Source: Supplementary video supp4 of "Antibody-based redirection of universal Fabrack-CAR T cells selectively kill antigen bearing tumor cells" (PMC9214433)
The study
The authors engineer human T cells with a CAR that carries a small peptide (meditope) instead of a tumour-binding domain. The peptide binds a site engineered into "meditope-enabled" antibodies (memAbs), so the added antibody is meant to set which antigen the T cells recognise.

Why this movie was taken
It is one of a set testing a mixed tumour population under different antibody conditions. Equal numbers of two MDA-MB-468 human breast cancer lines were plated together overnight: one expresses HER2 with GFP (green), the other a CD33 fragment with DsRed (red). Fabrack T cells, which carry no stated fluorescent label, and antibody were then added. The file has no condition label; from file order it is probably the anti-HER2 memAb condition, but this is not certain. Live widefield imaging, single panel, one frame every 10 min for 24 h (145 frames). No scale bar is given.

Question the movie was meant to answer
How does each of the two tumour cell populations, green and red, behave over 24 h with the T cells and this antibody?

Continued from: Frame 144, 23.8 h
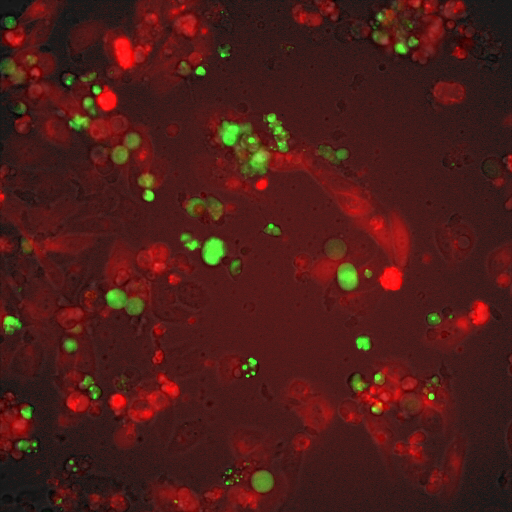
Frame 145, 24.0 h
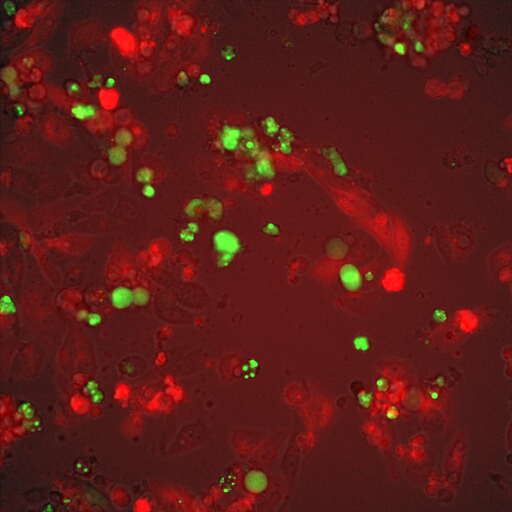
CD33 cells are still dividing at the end of the movie, while the HER2 population survives mainly as rounded cells and corpses. Near the upper right edge, a CD33 cell that was one elongated body at 23.8 h is two similar round bodies at 24.0 h. This is probably cytokinesis, completed within 10 min. The long CD33 spindles right of centre remain attached beside HER2 debris.

HER2 corpses mostly move and regroup: lobed bodies at upper left gather into one mass, and the string beside the central cluster separates into two clumps. The bright, coarsely lobed HER2 body near the centre shifts and now carries a ragged lobe. A small HER2 fragment nearby has probably come to rest against it, though a new bleb is possible. Other smooth HER2 spheres persist without respreading.

Overall, the area occupied by GFP-bright HER2 cells ends at about a fifth of its starting value, against roughly 57-95% in the four companion movies, one of which instead loses its spread CD33 cells. That contrast fits anti-HER2 memAb-directed killing. Because none of these movies is labelled and no synapse is resolved, it cannot prove that mechanism or explain the CD33 deaths.

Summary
Fabrack T cells should recognise a tumour cell only after a memAb binds its antigen and docks the CAR's meditope, triggering release of perforin and granzymes. At 0 h, HER2 cells form spread clusters among flat CD33 cells. By 2.8 h, HER2 sheets separate and the first cells bleb; the blebbing is the telling part, because sheets also loosen where HER2 cells survive. Through 4-8 h, individual HER2 cells retract, then collapse within tens of minutes into lobed bodies, as expected of caspase-driven contraction. The collapses are staggered, and some rounded HER2 cells respread or divide (8.7, 16.7, 19.0, 19.8 and probably 21.5 h). The GFP-bright HER2 area halves by about 9 h and ends near a fifth of its start. The large upper cluster is a blebbed mass by 13.5 h, and the last few spread cells fail after about 20 h. CD33 cells also die, clearly from 7.3 h, but many stay attached and several divide, as late as 24 h. By then, HER2 cells are mainly corpses with a few smooth spheres. T-cell synapses were never resolved, so the killing mechanism is inferred.

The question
The movie answers partly. HER2 (GFP) cells go from many spread clusters at 0 h, through isolated spindles, spheres and blebbed bodies at 7.5 and 13.5 h, to few attached cells at 17.3 h and almost none at 24 h. CD33 (DsRed) cells keep spread and elongated members throughout, including the long spindles right of centre at 24 h, but they also suffer real losses, with many rounded or lobed bodies by 17.3 and 24 h. The companion movies strengthen the reading: HER2 area ends at about 84% and 61% of its start in two where both populations keep spread cells, 95% in one where spread CD33 cells are lost instead, and 57% in one where both populations deteriorate, against 21% here. Two-way selectivity across the set fits an antibody choosing the target, and this movie fits anti-HER2 memAb. The outcome is HER2-biased, not exclusive. Condition labels, replicates and CD33 counts are missing, so the degree of selectivity cannot be established.

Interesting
1. CD33 cells often die beside HER2 corpses (7.3, 15.0 h; mixed clumps at 24 h). Elsewhere, T cells activated by antigen-positive cells lysed antigen-negative neighbours only when close by, helped by cytokine-induced ICAM-1 and FAS (PMC5570333), and CAR T-cell IFN-γ can also kill sensitive cells at a distance (PMC10368531). But some CD33 cells die away from HER2 debris, clumping may gather corpses, and occasional CD33 death also occurs in a companion movie where most HER2 cells survive. Confidence is low to moderate. Test with CD33 cells alone plus memAb and T cells, IFN-γ/TNF or FAS blockade, and distance-based death analysis.

2. Some cells stay round long before dividing: a CD33 cell from 15.5 to 18.8 h, and HER2 cells for about 1.3-2 h before the 8.7, 19.0 and 19.8 h divisions, while others split within about half an hour. Mitotic stress is possible in both populations, whether from T cells, the line itself or illumination, which lengthens mitosis in other human cells (PMC10620154). Two bright HER2 pairs also lose their waist (4.0-5.2 h; 23.0-23.7 h), either by failed separation or by one half rolling over the other. The CD33 delay is clear; the causes are unknown. Test with histone and membrane reporters, with and without T cells.

3. A few smooth HER2 spheres retain GFP to 24 h. Smooth round HER2 cells are also common in a companion movie where HER2 cells survive, and some here divided, so roundness is neither death nor resistance. They may have low HER2, evade contact after detaching, or be dying slowly. Viability is uncertain. Test with HER2 staining, a membrane-exclusion dye, caspase reporter and replating.

